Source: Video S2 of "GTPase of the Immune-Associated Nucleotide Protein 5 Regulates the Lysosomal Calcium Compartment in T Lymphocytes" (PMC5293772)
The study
GIMAP5 is a GTPase-family protein needed for the survival of T lymphocytes; rats carrying the lyp mutation lack it. The authors ask where the protein sits in the cell and how it influences cellular calcium, using primary T lymphocytes and cultured cells that express tagged versions of the protein.

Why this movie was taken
Rat GIMAP5 has a C-terminal transmembrane (TM) domain. To test what this domain does, the authors made a version without it from the shorter rat isoform (GIMAP5v2ΔTM; labelled "RFP-GIMAP5NoTM" in the frames). Here HEK293T cells stably expressing this truncated protein, tagged with the red fluorescent protein RFP, are filmed live. Red shows the tagged protein; there is no other marker. Single panel. The printed clock (apparently h:min:s) runs from 00:00:00 to 00:05:08 over 32 frames, about 10 s apart. The printed scale bar reads 500 µm, which is far too large for cells of this type, so it should not be used for sizes.

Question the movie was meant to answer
How is GIMAP5 lacking its TM domain distributed in living cells, and does that distribution change over about 5 min?

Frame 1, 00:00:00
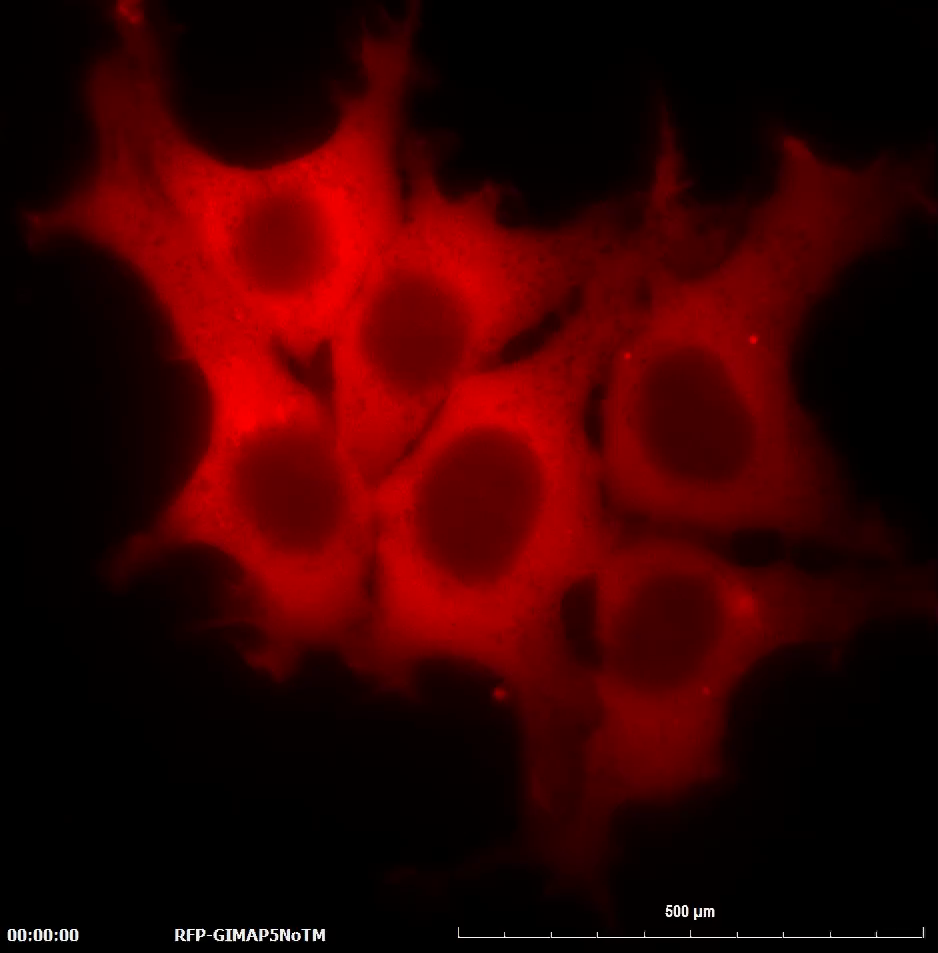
GIMAP5 is a GTPase that T lymphocytes need to survive. In other work the full-length protein is anchored to lysosomes and certain vesicles by its C-terminal segment, while its N-terminal part associates with microtubules (PMC8201404). These HEK293T cells instead make an RFP-tagged form without that anchor, so the movie asks where the rest of the protein goes, and whether it stays there.

At the start, six adherent cells with tapering processes hold the truncated protein throughout the cytoplasm, out into their extensions, as expected for a largely soluble protein. No microtubule-like filaments stand out. The nuclei are a little over half as bright as the cytoplasm beside them. The fusion protein, probably about 60 kDa, lies near the 40–60 kDa range often cited for passive passage through nuclear pores (PMC9437005), so slow entry without an import signal could suffice; part of the nuclear signal may be out-of-focus cytoplasm. Tiny dark spots in the cytoplasm are probably vesicles or other organelles that exclude the protein. Stronger signal beside some nuclei may simply reflect thicker cytoplasm, and differences between cells probably reflect expression level as well as thickness. A few bright puncta, including two near one nucleus, could be aggregates or protein in degradative compartments; without a second marker, their identity remains open.

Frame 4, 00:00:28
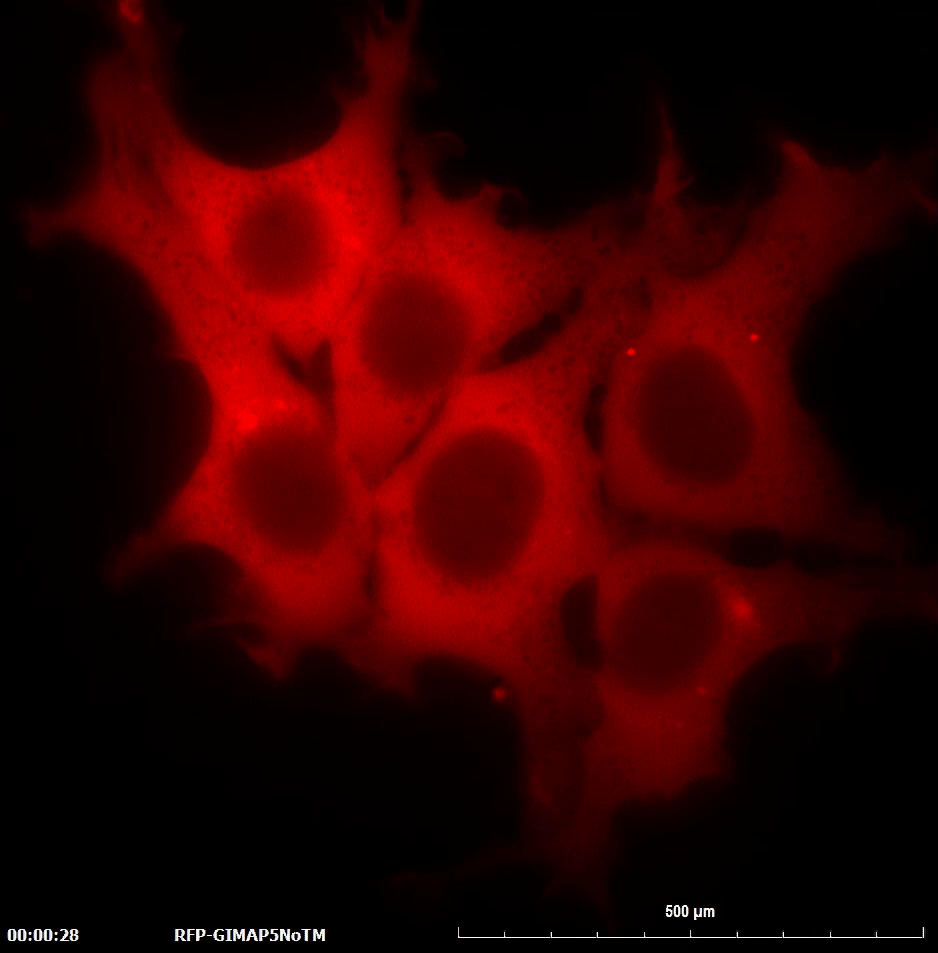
The truncated GIMAP5 keeps its diffuse cytoplasmic distribution over these 28 seconds: extensions stay filled, no pool visibly moves onto membranes, and nuclei and cytoplasm fade together at an unchanged ratio. A freely diffusing protein could cross much of a cell in this time, so the unchanged pattern probably reflects a steady state in which molecules keep moving. The overall dimming of about 7% is more likely photobleaching than protein loss.

Beside the nucleus of one strongly expressing cell, the bright zone contains compact spots, so thicker cytoplasm alone does not explain it. They were already faintly present at the start and stand out better as the near-saturated cytoplasm around them dims and the picture gains detail, so no new recruitment is shown. They could be aggregates or protein in endosomes or lysosomes near the cell centre. The two puncta near another nucleus persist and shift only slightly, fitting confined particles rather than long-range transport along microtubules. At one neighbouring cell's free edge, a small lobe that was already present rounds out and gains a brighter outer margin, probably through local actin-driven ruffling or blebbing, with the soluble protein faintly filling it.

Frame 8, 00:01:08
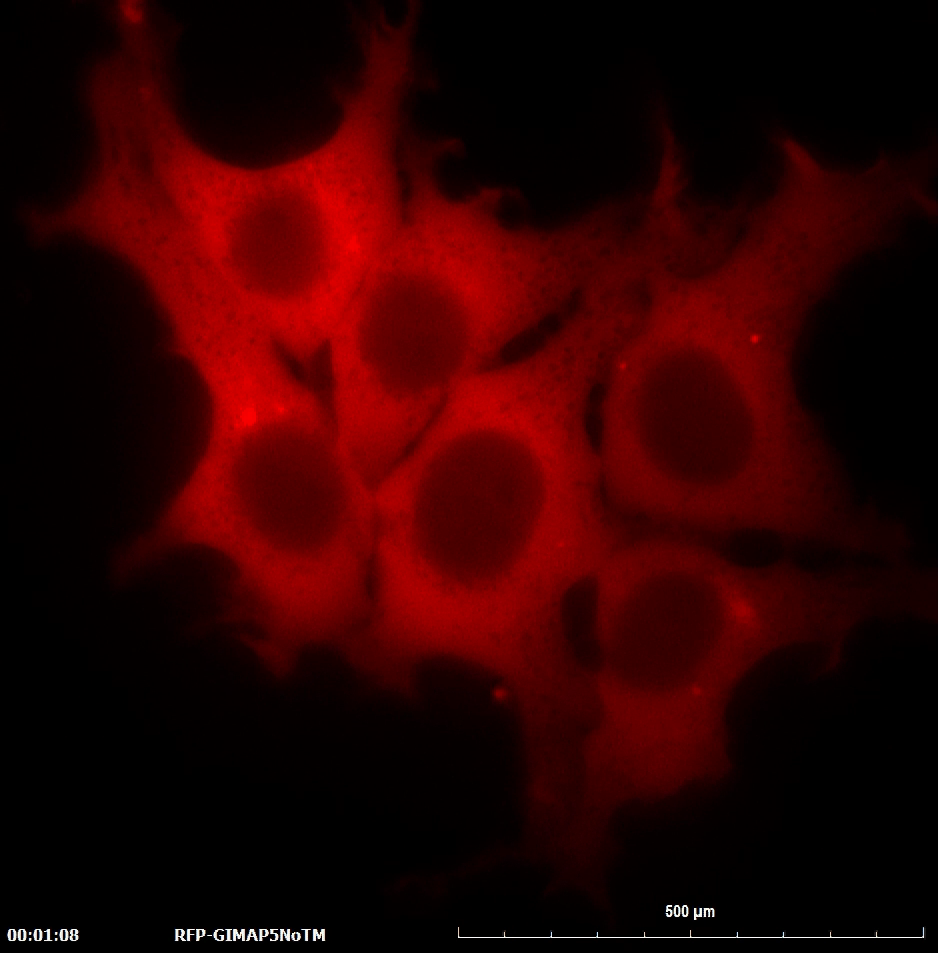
The truncated GIMAP5 still behaves as a soluble cytoplasmic protein: over these 40 seconds the nuclei stay dim, the vesicle-like dark spots still exclude it, and no membrane pool builds up. The dimming continues gently across all cells, again more like bleaching than protein loss.

The minor bright particles do not all behave alike. Of the pair flanking one nucleus, one barely moves while the other hops along the nuclear side, comes partly back and hops out again, ending about a seventh of a nuclear width away. It weakens on each outward hop, probably through a change of depth. That revises my earlier reading of both as confined: one could be carried on a motile endosome or lysosome, though a loosely held aggregate remains possible. A faint speck in the central cell instead drifts steadily one way, by about an eighth of a nuclear width, too slowly for a sustained motor-driven run. A bright spot at the cluster's lower margin stays fixed, so these movements are not stage drift. The perinuclear spots in the strongly expressing cell persist, so they are lasting structures.

At the neighbouring cell's free edge, the rounded lobe has become a thin, curled rim, which favours an actin-driven ruffle folding back over a bleb.

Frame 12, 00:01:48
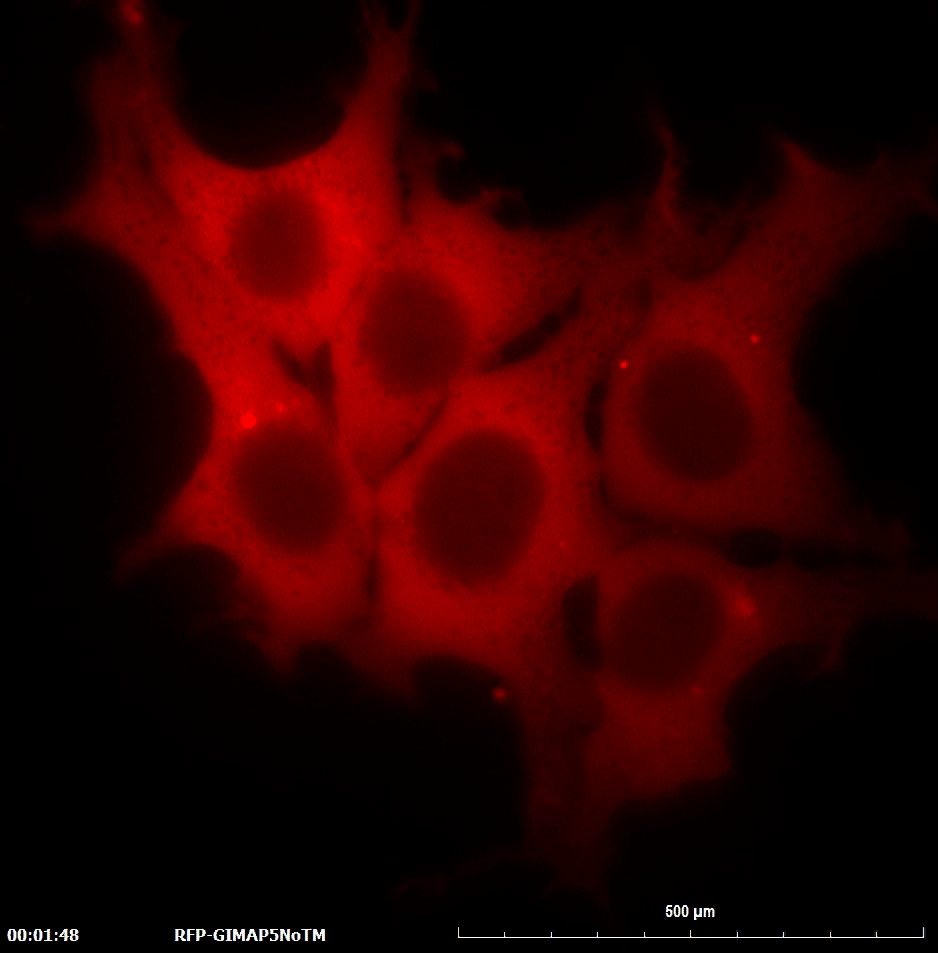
The truncated GIMAP5 stays spread through the cytoplasm and largely out of the nuclei, so after nearly two minutes there is still no sign of it collecting on membranes. The cells keep their contacts and extensions, and the slow overall dimming still fits bleaching.

Only the bright particles change noticeably. Of the pair flanking one nucleus, the punctum that had been hopping regains its brightness within about 20 seconds with little sideways movement, while its partner dims hardly more than the cells as a whole. Bleaching cannot explain a gain, and a gain in one beside a near-steady partner argues against a uniform focus shift, so this particle probably changes depth on its own. This pause in lateral travel leaves microtubule-based transport less well supported, though stop-and-go movement of a vesicle remains possible. The speck in the central cell likewise stops drifting.

The large perinuclear spot in the strongly expressing cell persists and looks rounder, whereas a small one beside the uppermost nucleus becomes a short, less compact streak without clearly weakening.

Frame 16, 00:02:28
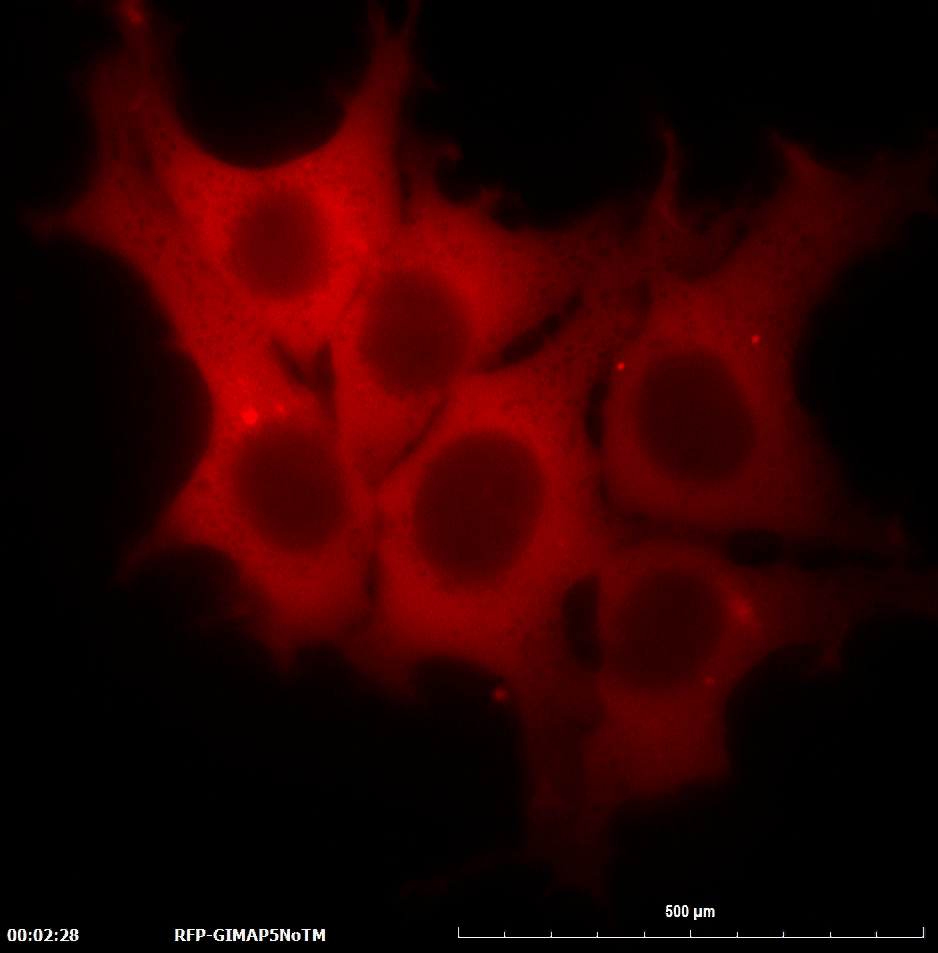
The truncated GIMAP5 remains a soluble cytoplasmic protein. Nuclei stay dim, the vesicle-like dark spots still exclude it, and no membrane pool forms, while the gentle dimming continues.

The clearest movement is in the lowest cell, where a small particle sharpens and travels along the nuclear margin by about a fifth of a nuclear width within some 20 seconds, then gives back about a third of that distance in the last 10. If this nucleus is 10–15 µm wide, as is typical of such cells, the outward trip averages 0.1–0.15 µm/s, slower than a sustained motor-driven run, although a short fast run could hide between frames. Reversal fits a vesicle in a brief, interrupted transport step or an aggregate pushed by cytoplasmic motion.

The pair flanking the neighbouring nucleus and the large perinuclear spot in the strongly expressing cell only creep, so they are probably tethered or caged by surrounding cytoplasm. The faint speck in the central cell vanishes and returns weakly, which suits movement in and out of focus. These particles remain a minor fraction of the protein.

On the upper free edge, a thin process draws back its faint tip by about a tenth of a nuclear width, through retraction or bending out of focus.

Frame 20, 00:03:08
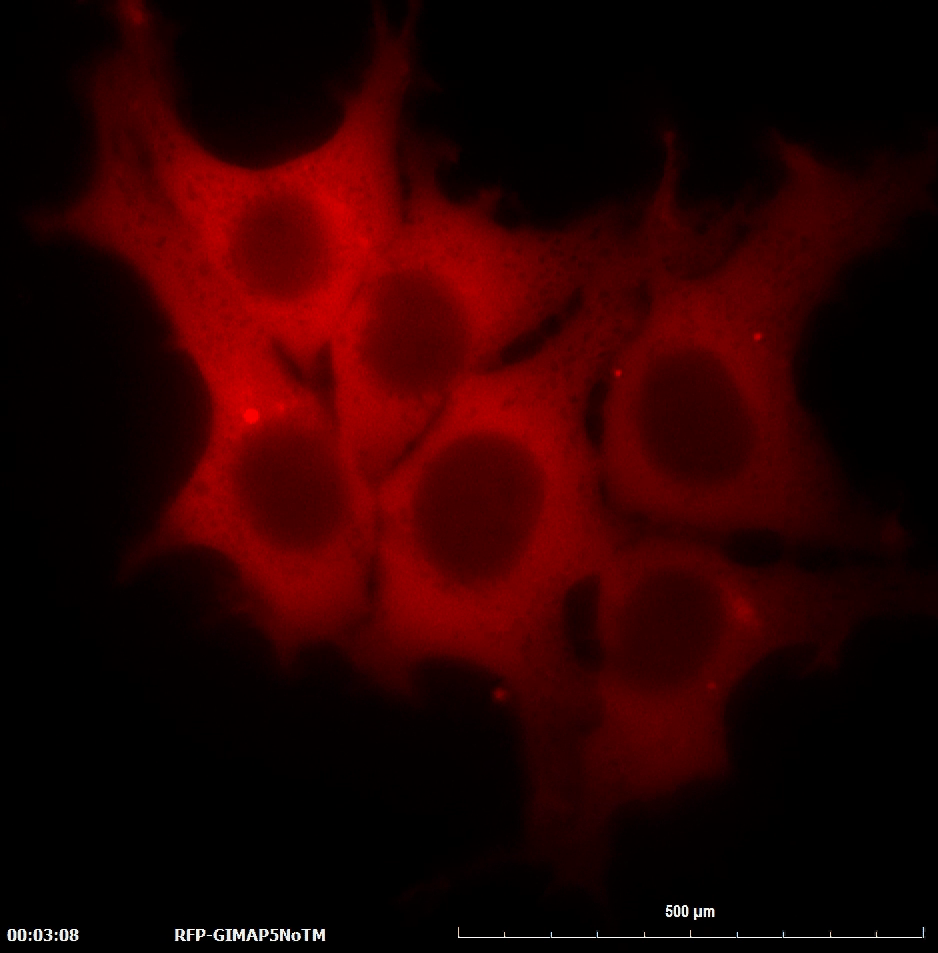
The truncated GIMAP5 still fills the cytoplasm and stays low in the nuclei. Past three minutes, then, the cells show no sign of delivering it to membranes, consistent with a protein that lacks stable anchorage.

The two puncta flanking one nucleus shift in roughly opposite directions, one along the nuclear side by a net sixteenth of a nuclear width, with a brief hop out and back, and the other less, slightly outward. Stage drift would move both together, so each is probably jostled locally in crowded cytoplasm, with no directed run. The particle in the lowest cell brightens briefly, then dims again and barely advances, which makes its earlier shift look like a brief episode. The large perinuclear spot stays put at about the same width. Its core is saturated in the display, so whether it gains or loses protein inside cannot be judged.

At the neighbouring cell's free edge, the curled rim becomes fainter and flatter, probably as the ruffle subsides. The nearby thin process ends in a brightening bead where it earlier tapered, as expected if cytoplasm gathers at the tip of a retracting process.

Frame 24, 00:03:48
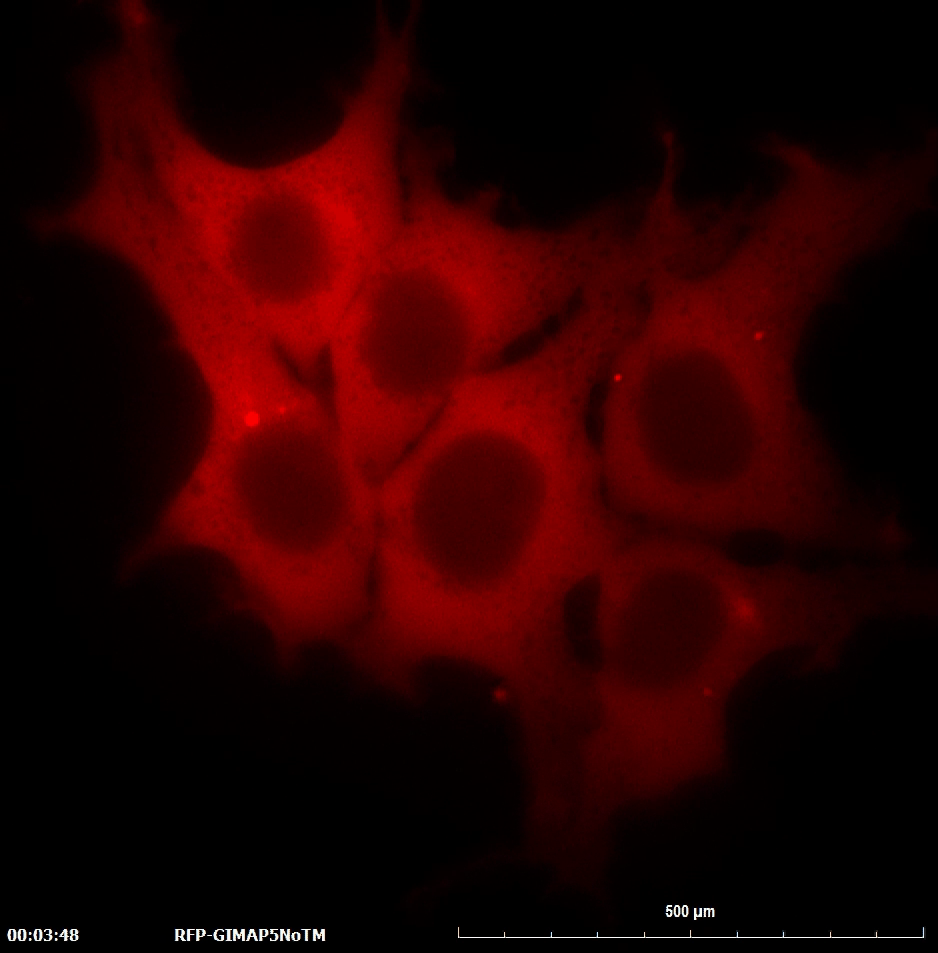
The truncated GIMAP5 remains a soluble cytoplasmic protein. After almost four minutes the nuclei still hold little of it and no organelle membranes become outlined, so any membrane binding must be too weak or brief to build a visible pool.

The particles continue to move locally. In the lowest cell, the small particle lingers near its outward position, then in the last 10 seconds steps back along the nuclear margin by about a ninth of a nuclear width, ending nearly as far from the nucleus as before. A second move, opposite to its earlier one, suits a vesicle in brief, reversible transport steps or an aggregate swept to and fro by the cytoplasm. One of the pair flanking the neighbouring nucleus creeps slightly along its side while that nucleus stays still, so this movement is local.

Beside the large perinuclear spot, a hazy companion becomes compact by the end, whereas a faint spot next to the uppermost nucleus disappears. Movement through the focal plane explains both more simply than assembly and dispersal. At the free edge where the ruffle had curled, the remaining hook gives way to a faint, rounded lobe, probably through continuing actin remodelling.

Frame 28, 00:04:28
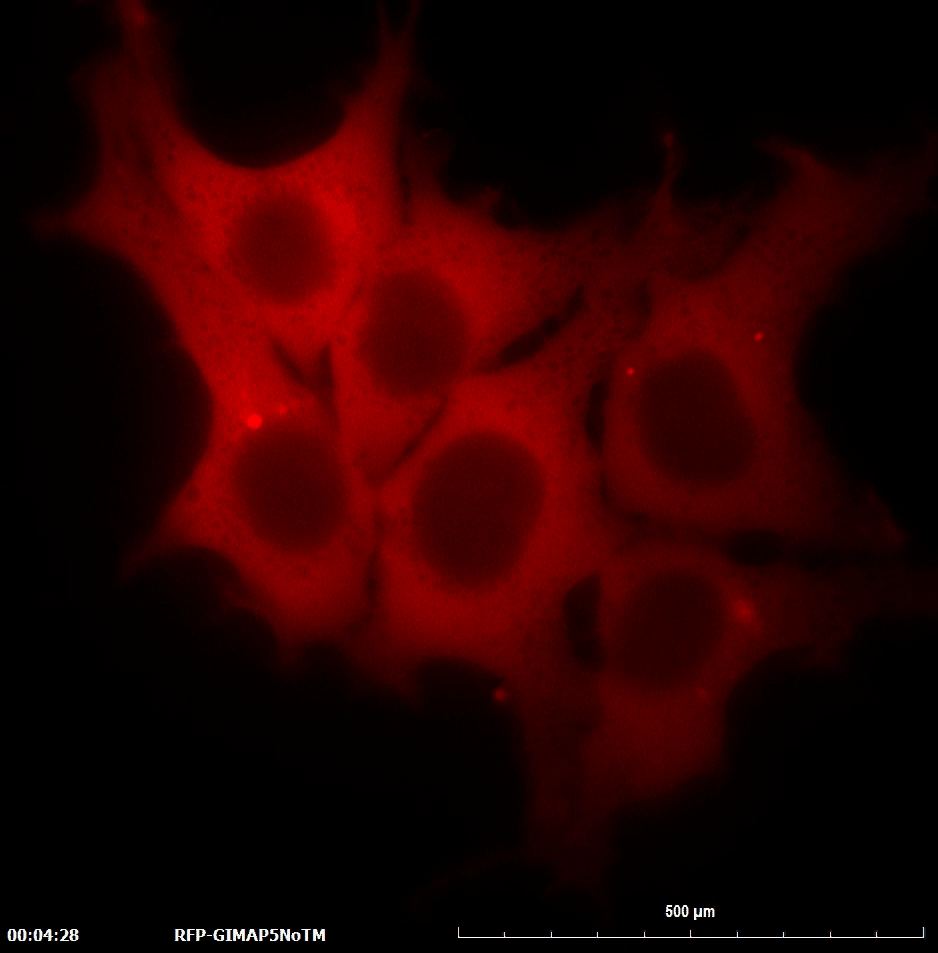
The truncated GIMAP5 remains a soluble cytoplasmic protein. After almost four and a half minutes the nuclei are still low and no membrane pool has formed, so the pattern looks like a stable steady state.

The clearest particle movement is in the cell whose nucleus is flanked by two puncta. One dims as it moves about an eighth of a nuclear width along the nuclear side in roughly 10 seconds, then reverses and travels slightly farther back over the next 30, ending brighter again and closer to the nucleus. The nucleus and its partner punctum barely move. Reversal suits a vesicle moved by opposing microtubule motors, but a loosely caged aggregate could also wander this way.

In the lowest cell, the small particle stays almost in place but loses about half its contrast, probably by moving partly out of focus. The large perinuclear spot only creeps and does not widen.

At the upper free edge, the faint lobe gains a thin bright line along its margin, as the earlier ruffle did, so a second fold is probably forming at the same site. The edge therefore stays active while the distribution of the protein holds steady.

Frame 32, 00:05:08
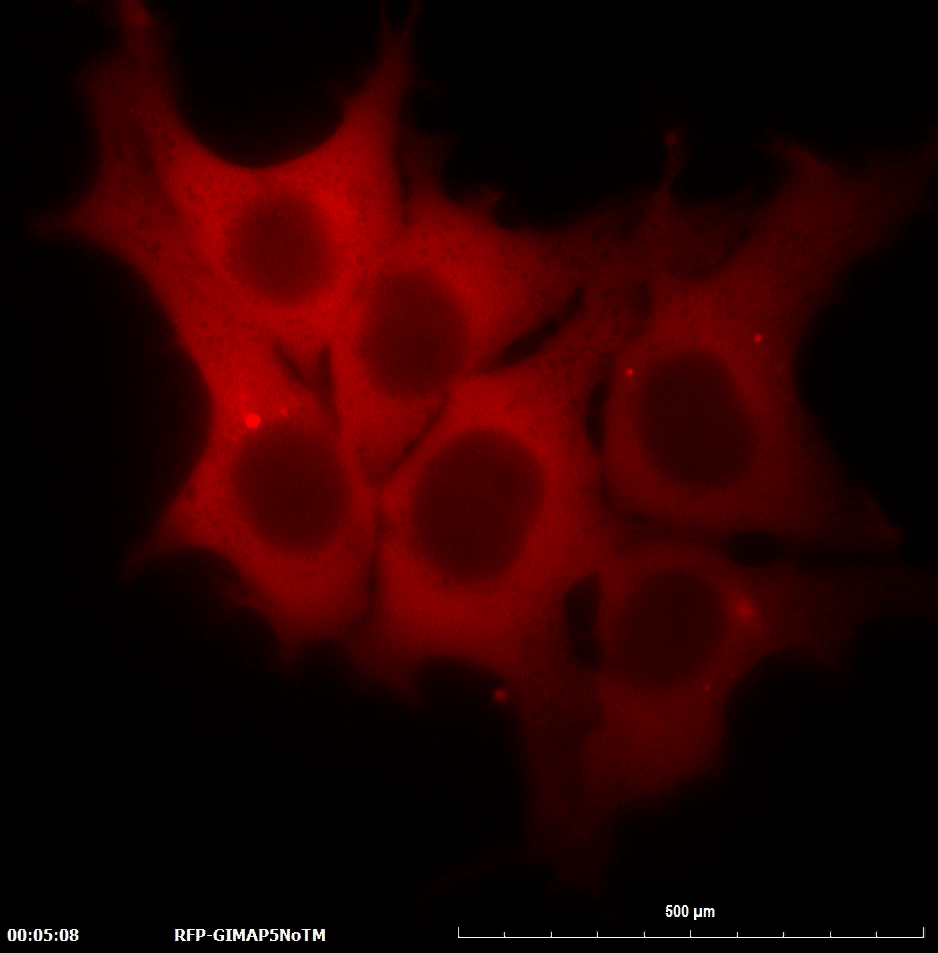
The truncated GIMAP5 ends the five minutes as it began, a soluble cytoplasmic protein that is low in the nuclei and outlines no organelle membranes. This fits the transmembrane segment being needed for stable membrane anchorage. That conclusion rests on comparison with the full-length protein, which this movie does not include; in the paper's Video S1, full-length GIMAP5v2 in the same cell type outlines many ring-like vesicles.

In the lowest cell, the small particle that had weakened is a compact, higher-contrast point again by the end, about a twentieth of a nuclear width from where it was. Its recovery supports the earlier reading that it had moved partly out of focus. The punctum that had just reversed beside the neighbouring nucleus now barely moves, and so does its partner, so its excursion was a brief episode, compatible with either intermittent vesicle transport or a caged aggregate.

Near the large perinuclear spot, the small companion holds its brightness while another faint speck becomes clearer, probably by coming into focus. The large spot itself persists without widening.

At the free edge, the thin line on the lobe is brightest about 10 seconds into the interval and is gone by the end, leaving a faint fan-shaped lobe, so this second fold is short-lived.

